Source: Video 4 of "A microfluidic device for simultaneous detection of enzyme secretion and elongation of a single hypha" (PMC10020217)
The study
The authors build a microfluidic device that traps single spores (conidia) of the filamentous fungus Trichoderma reesei, so that each hypha grows along its own narrow channel under constantly perfused medium. They use it to follow growth, processes inside the hypha and enzyme production.

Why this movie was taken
It is one of several showing that the device can be used to watch nuclei in a living hypha. The strain is QM9414 expressing histone H2B fused to AcGFP1, so nuclei are green. Confocal microscope; top panel, bright field plus GFP; bottom panel, GFP alone, with a white circle marking one nucleus being followed. The printed clock runs from 0:00 to about 2:40 (min:s). The legend states 10 s intervals. Printed scale bar 10 µm (the legend says 5 µm, so use the printed one). Channel width is probably 15 µm. The frames do not label which end leads to the hyphal tip.

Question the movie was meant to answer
How do individual nuclei, including the circled one, move within the hypha over time, relative to one another?

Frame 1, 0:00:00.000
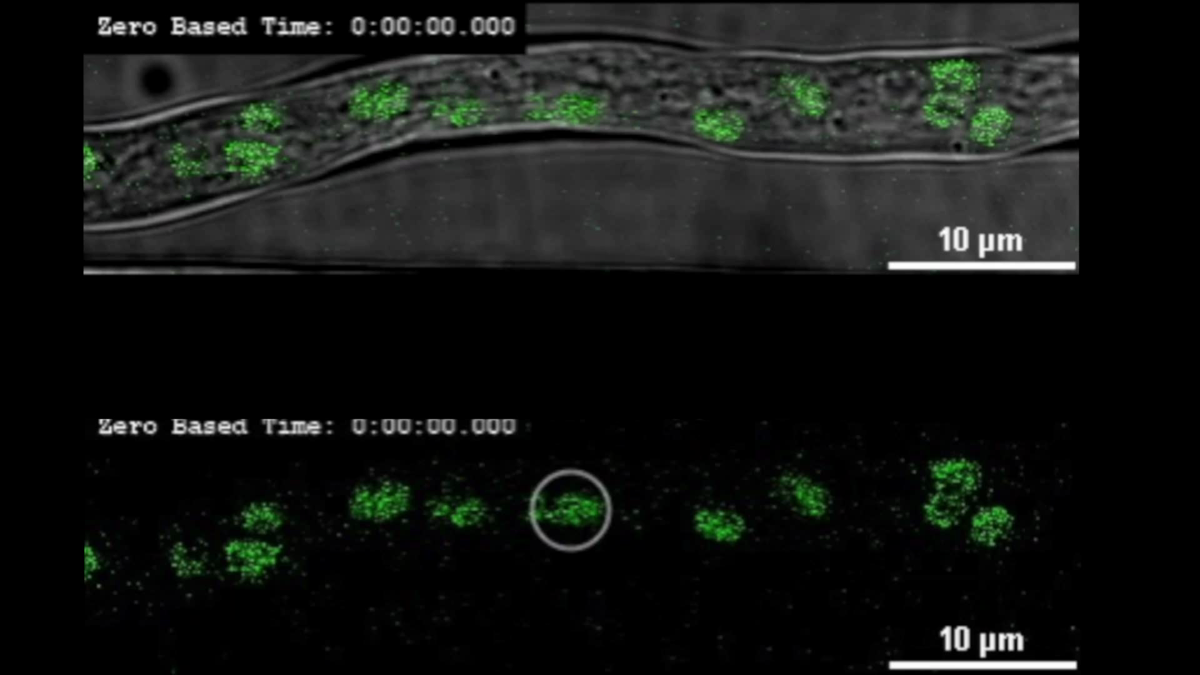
This hypha of *Trichoderma reesei* is a multinucleate tube: many nuclei share one cytoplasm inside a single wall, and H2B-AcGFP1 marks each one by its chromatin. In other filamentous fungi, cytoplasm flows in bulk toward the growing tip, driven by turgor and passing through septal pores, while dynein and kinesins working on microtubules pull nuclei forward, hold them back or space them apart. Bulk flow alone should carry neighbouring nuclei along together, whereas motor forces acting on single nuclei should make them change spacing, overtake or reverse. Following the circled nucleus against its neighbours tests which pattern dominates.

At the start, about a dozen nuclei occupy roughly 53 µm of a hypha 5-6 µm wide, with granular, organelle-rich cytoplasm between them and no clear septum in view. The nuclei are unevenly spaced: three crowd together at one end, while others sit singly, so no strict spacing is being enforced. Most are rounded, about 3 µm across, with dispersed chromatin and no obvious mitotic figures, which suggests interphase. The circled nucleus is drawn out along the hyphal axis with a fainter end, possibly under pulling force, though a second, out-of-focus nucleus could look the same. Direction of travel cannot yet be judged.

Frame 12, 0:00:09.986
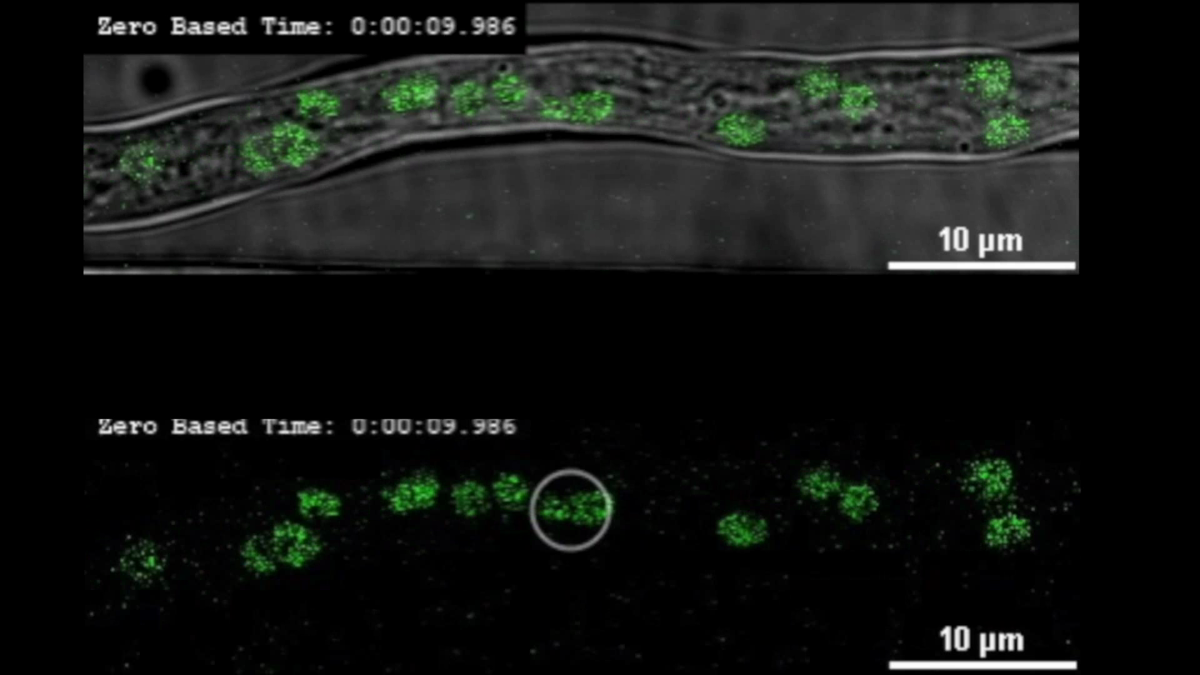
The whole nuclear population has advanced in one direction, toward the end where three nuclei were crowded, while the hyphal wall stayed put, so this is transport inside the cell and not drift. A shared direction fits bulk cytoplasmic flow, probably tipward, although the tip is not in view. The advance is uneven, however. If nuclei are matched by order and position, the circled one moved about 1 µm in 10 s, while several at the trailing end moved about 2-4 µm (roughly 0.2-0.4 µm/s). They have therefore closed up behind it. Faster flow mid-tube than near the wall, tethering to microtubules, or motor pulling could each produce this spread, and one interval cannot separate them.

The circled signal now shows two adjoining lobes, so the earlier "stretched" nucleus was more likely two overlapping nuclei. Other blurred signals also resolve into pairs, making the first count too low; rotation or a focus change explains this more simply than division. The leading trio now shows only two nuclei, the third having probably left the field or focus.

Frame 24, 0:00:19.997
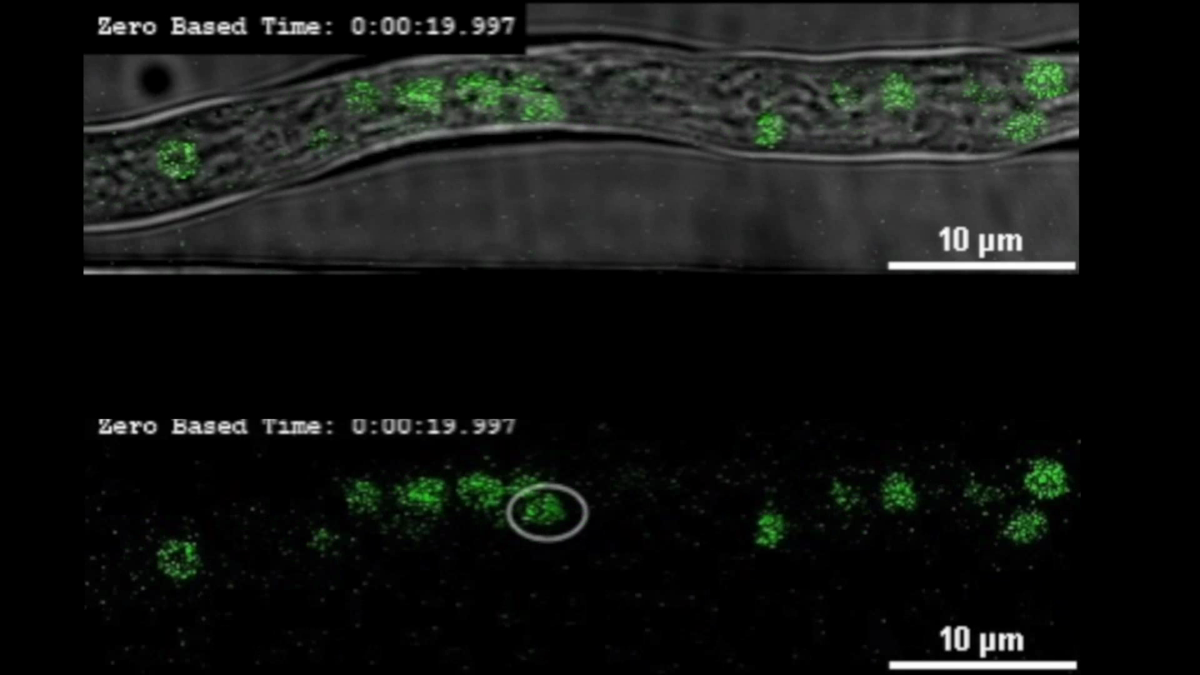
The circled nucleus now appears to move against the general advance, the first sign in this movie that individual nuclei are not simply carried by the stream. Most nuclei ahead of it, and the rearmost one, advanced about 1-3 µm (0.1-0.3 µm/s), while the tracked position slipped back about 1.3 µm. The nuclei behind have packed up against it, and the gap to the next clear nucleus ahead has grown from about 8-9 to 12 µm. Bulk flow alone would not normally reverse one nucleus among advancing neighbours, so a microtubule motor such as dynein may be pulling it back, or a local eddy may have caught it.

The reversal is provisional: only one of the two lobes remains, and if the leading nucleus left focus, the trailing one need have moved back only about 0.5 µm. Other nuclei also faded or appeared, showing movement in depth. The rearmost nucleus has a dark centre, probably its nucleolus, which fits interphase.

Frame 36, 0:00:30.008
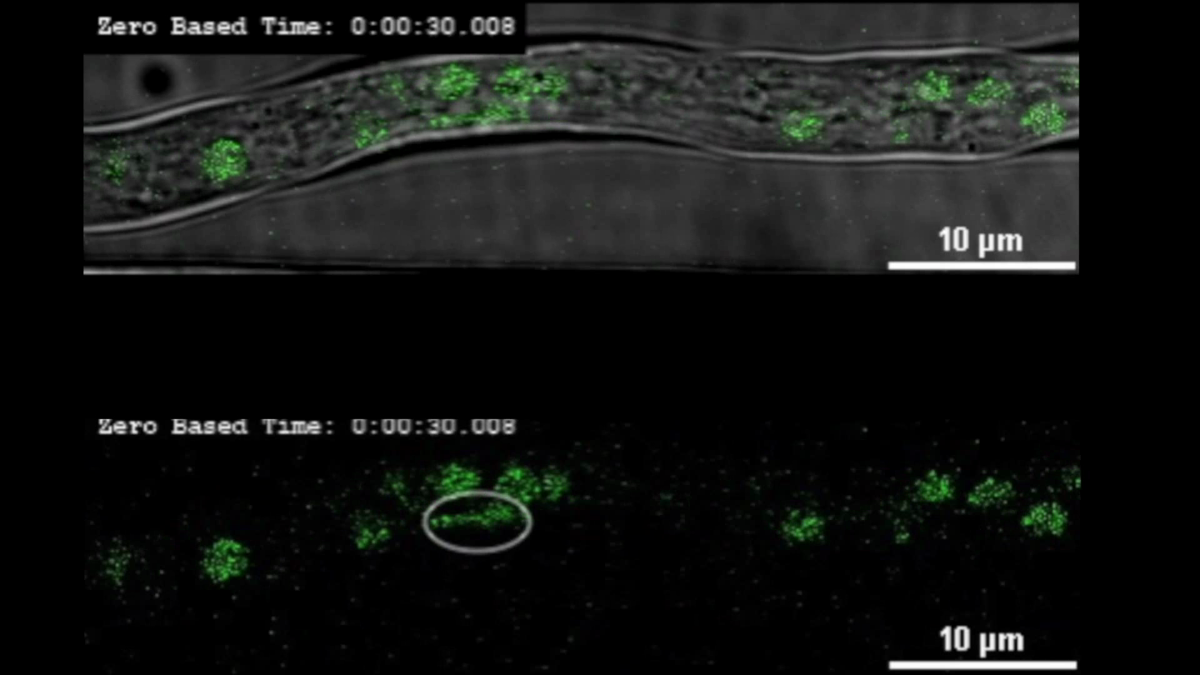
The circled nucleus now appears to be pulled backward through the stream, which strengthens the earlier, provisional reversal. Its bright body slid back about 2.5 µm (0.25 µm/s) while most neighbours advanced 1-2.6 µm, so nuclei that were beside or behind it now lie ahead. It has also changed from a rounded shape into a strand about 4-5 µm long, running close to the wall, with its thin end pointing in its direction of travel. Such a tapered leading end is what a local force on the envelope would produce, probably dynein or a kinesin walking along a microtubule. A slow layer near the wall could delay a nucleus but not reverse it, and an eddy now seems less likely because nearby nuclei kept advancing.

The rest still move as a loose population, and another nucleus has entered from behind. With 10 s between positions, a different nucleus rising into focus near the wall could still mimic this reversal.

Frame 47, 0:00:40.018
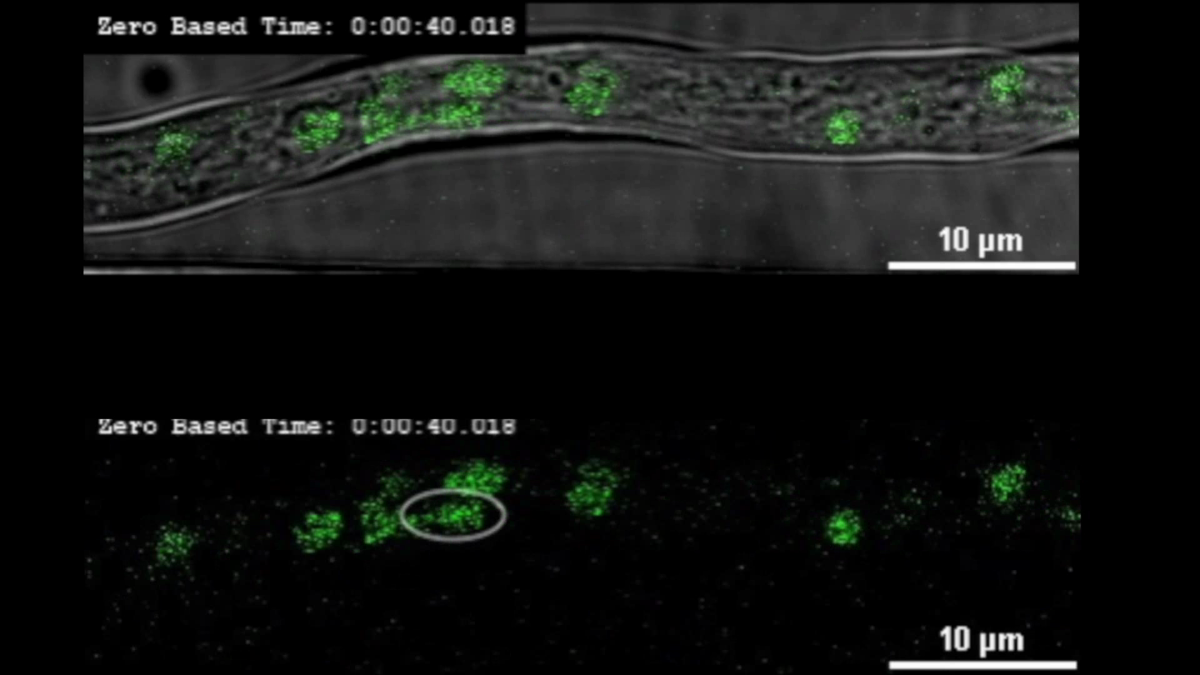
The circled nucleus is still travelling against the stream, for a third interval, so a lasting pull on it looks likelier than a passing eddy. Its main body slid back about 2 µm (0.2 µm/s), but its thin end moved back less than 1 µm, so the strand has shortened and filled out. This looks as if a motor on a microtubule first drew out the leading end and the elastic nucleus then followed it, though rotation or a change in focus could also alter the outline. The thin end now meets the nuclei behind.

Those nuclei barely moved (under 0.5 µm), while the round nucleus upstream probably advanced about 5 µm (0.5 µm/s), the fastest step so far, closing on the crowd. Slow flow near the wall, tethering or crowding at the bend could hold them back. Farther ahead, the once-joined pair now appears as one elongated signal about 2-4 µm on, and some leading nuclei have left the field or focus.

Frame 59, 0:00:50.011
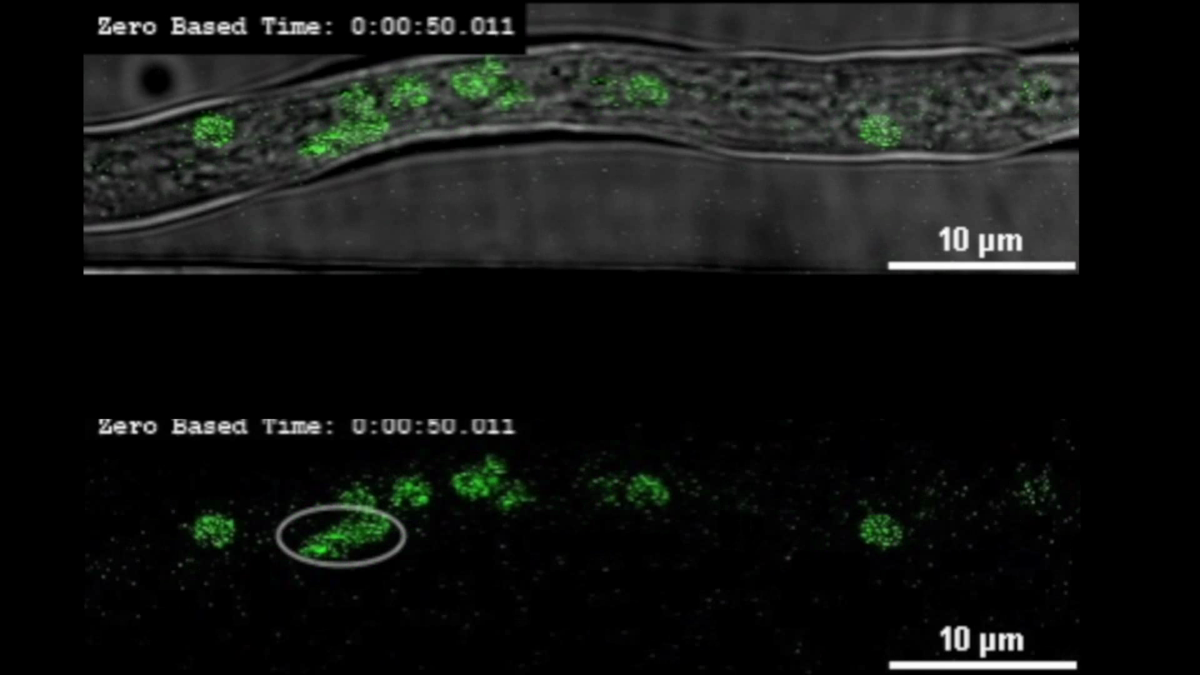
The circled signal has jumped back about 5-6 µm (0.5-0.6 µm/s), at least twice any earlier step, but this may be a change of nucleus and not a run. It is now a slanted strand about 5 µm long beside the wall on the inside of the bend, and it covers almost exactly the stretch where the two stalled nuclei lay 10 s ago. The plainer reading is that those two hardly moved and now overlap, while the nucleus circled before rejoined the advancing ones ahead. The strand carries about twice the H2B signal of the single nucleus behind it, which suits two nuclei.

The alternative is that a motor on microtubules, probably dynein or a kinesin, hauled one stretched nucleus back past both of them, while they advanced about 1.5-2 µm to lie beside or ahead of it. The cluster's total signal is nearly unchanged, so no nucleus need have left or entered, and it cannot separate these readings.

Clear nuclei at both ends of the view advanced about 2 µm, so the stream itself did not reverse. Matches within the cluster just ahead are uncertain.

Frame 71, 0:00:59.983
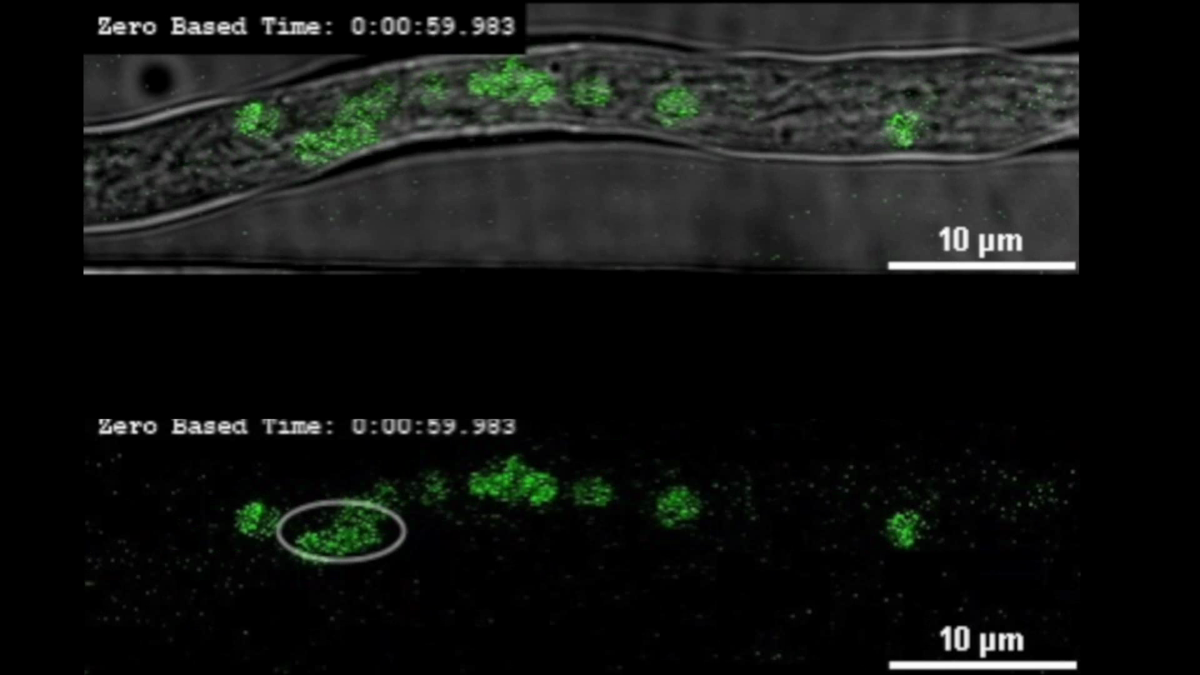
The circled signal no longer moves back, yet it is not swept forward either, so something still holds its nucleus or nuclei against the stream. Its centre slipped back less than 0.5 µm, while the rearmost nucleus advanced about 2 µm and nearly drew level with its trailing side, and clear nuclei farther ahead advanced about 1-1.5 µm. A motor that has stalled, opposing motors in balance, or a tether to microtubules could hold it, but so could slow flow near the wall.

The strand has filled out and lost its thin, bright leading end, as an elastic nucleus might when local pull eases. However, it now covers at least twice the area of a single round neighbour, with more than twice the signal, which strengthens the reading that two or more nuclei overlap here. Two overlapping nuclei that have barely moved for 20 s would make the 0.5-0.6 µm/s run unnecessary.

The cluster ahead moved on roughly 2 µm and merged in outline, probably by overlap, while fainter nuclei between it and the circle seem to be leaving focus.

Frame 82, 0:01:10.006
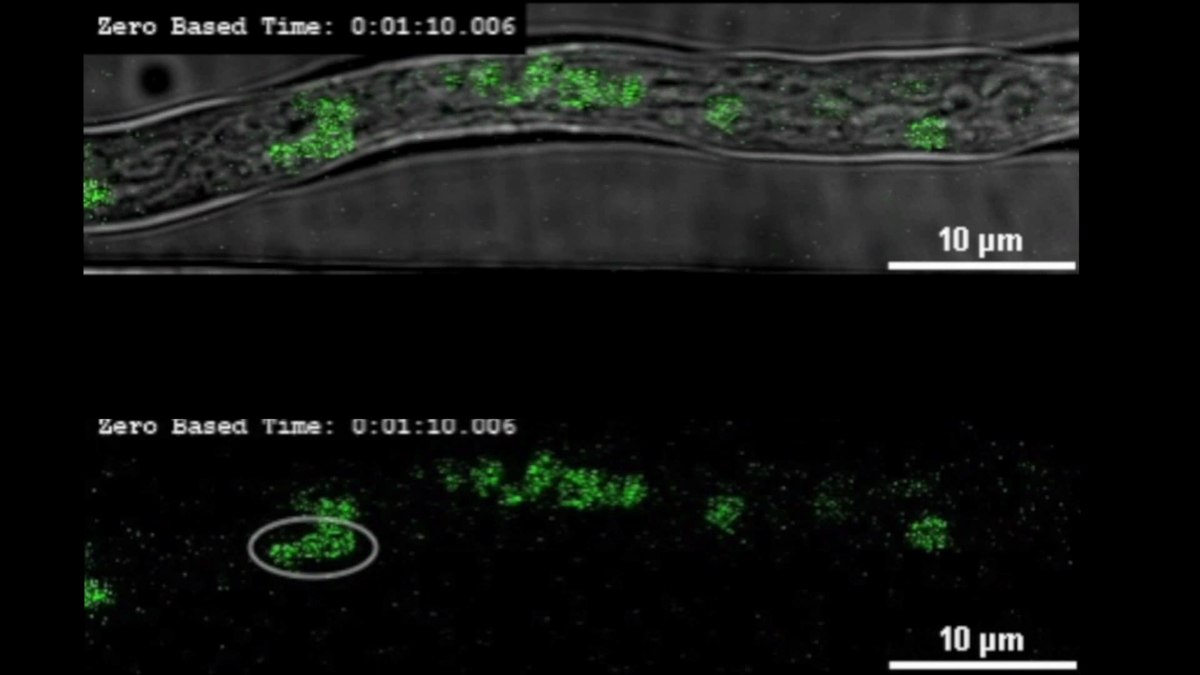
The circled signal creeps backward again after the pause, about 1.2-1.5 µm (0.12-0.15 µm/s), and is drawn into a strand about 4.5 µm long beside the wall, its narrow end leading. A motor, probably dynein or a kinesin, re-engaging could do this. But the narrow end also lies about where the nucleus behind would be after an ordinary 2 µm forward step, if that nucleus had crossed to the inner wall, so this interval's creep is weak evidence alone.

Another nucleus now lies alongside, touching it in outline. It is either the one that trailed, after an advance of about 3.5 µm, or a second nucleus pulling clear of the overlap. Farther ahead, clear nuclei advanced about 1.3-2.5 µm, the merged cluster spread into several bodies, and another nucleus entered from behind.

The hypha may also be preparing to divide this compartment. Facing bright points have become distinct on its two walls, beneath the passing cluster, where the walls were almost even at the start. A ring of new wall growing inward, an early septum, would appear this way, though no line crosses the tube yet.

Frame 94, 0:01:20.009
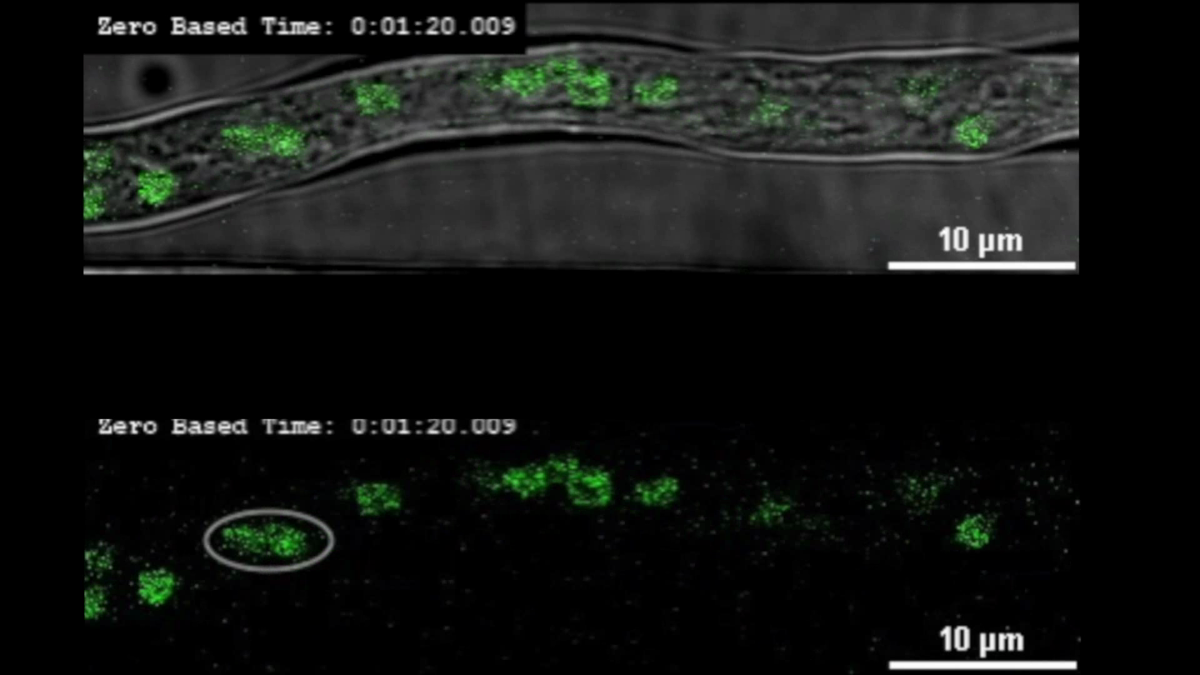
The circled nucleus is now clearly parting from the stream. It moved back about 2.6 µm (0.26 µm/s) while the neighbour that lay against it advanced about 2.7 µm, so the two are now some 6 µm apart. Their clean separation shows that they were distinct nuclei in contact, and that one stretch of cytoplasm can carry nuclei in opposite directions.

The circled nucleus has also left the inner wall for roughly mid-tube, yet it still runs backward. A slow layer at the wall is therefore a poorer explanation, and a motor on a microtubule track, probably dynein or a kinesin, a better one. Its fainter, narrower end still leads, as expected if it is pulled from the front, but at about 4.6 µm long and nearly twice its neighbour's area, it could still hide a second nucleus.

The flow elsewhere continues: the nucleus behind advanced about 3 µm, clear ones far ahead about 2.4 µm, and two more are entering from behind. In the cluster, one nucleus shows a dark centre, probably its nucleolus, again fitting interphase.

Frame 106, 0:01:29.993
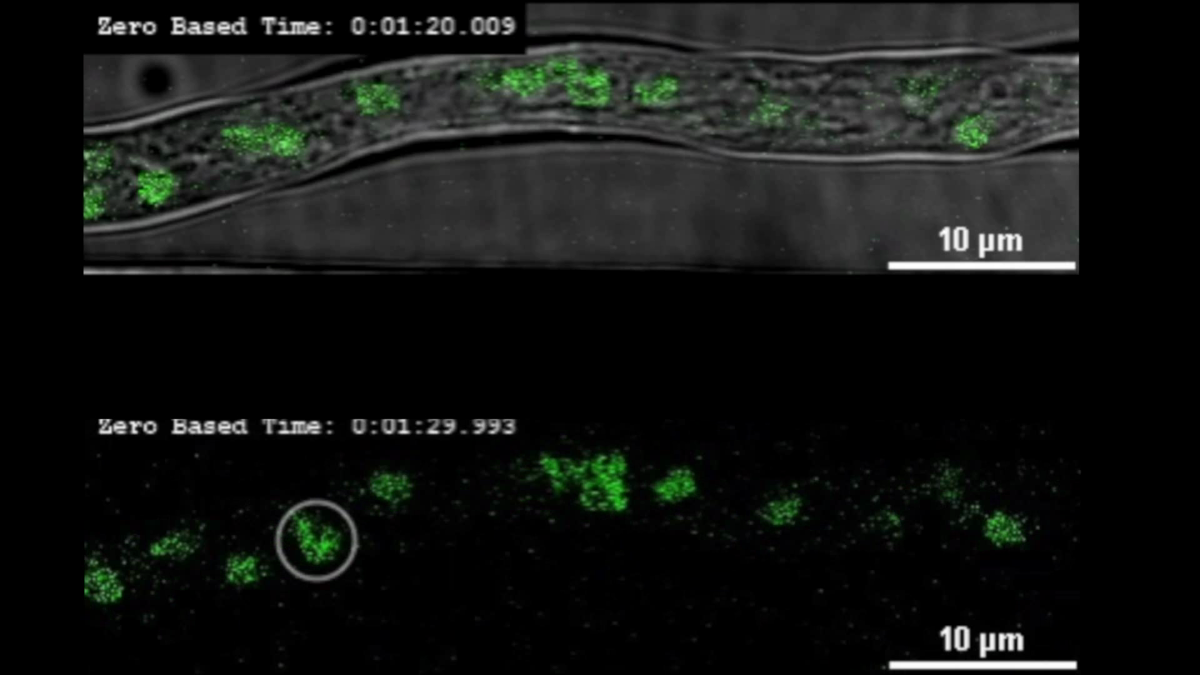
The circled nucleus appears to have reversed again and now travels with the stream, as if the backward pull had been lost or overpowered. Its centre advanced about 2.5-2.8 µm (0.25-0.28 µm/s), but its bright body advanced only about 1.7 µm; the rest comes from its narrow rear end drawing in as it shortened from about 4.6 to 2.5 µm. Recoil of this kind would fit release of an elastic nucleus from a motor, or one set of motors yielding to another. The remaining narrow end still points backward, now as a trailing tail, so some tether may persist.

Its total H2B signal fell only by about a fifth and is still about twice that of most single neighbours, so little of it was lost in the turn. That favours recoil over departure of a second nucleus, although it may still be two nuclei in overlap or one unusually bright one.

Clear nuclei ahead advanced just 0.4-1.7 µm. A nucleus has appeared about 4 µm behind the circled one: it either advanced 4.7 µm (0.47 µm/s) from the rear or came into focus there. Such uneven speeds argue against uniform flow, if matched correctly. The combined panel still shows 1:20, so positions relative to the wall cannot be checked directly here.

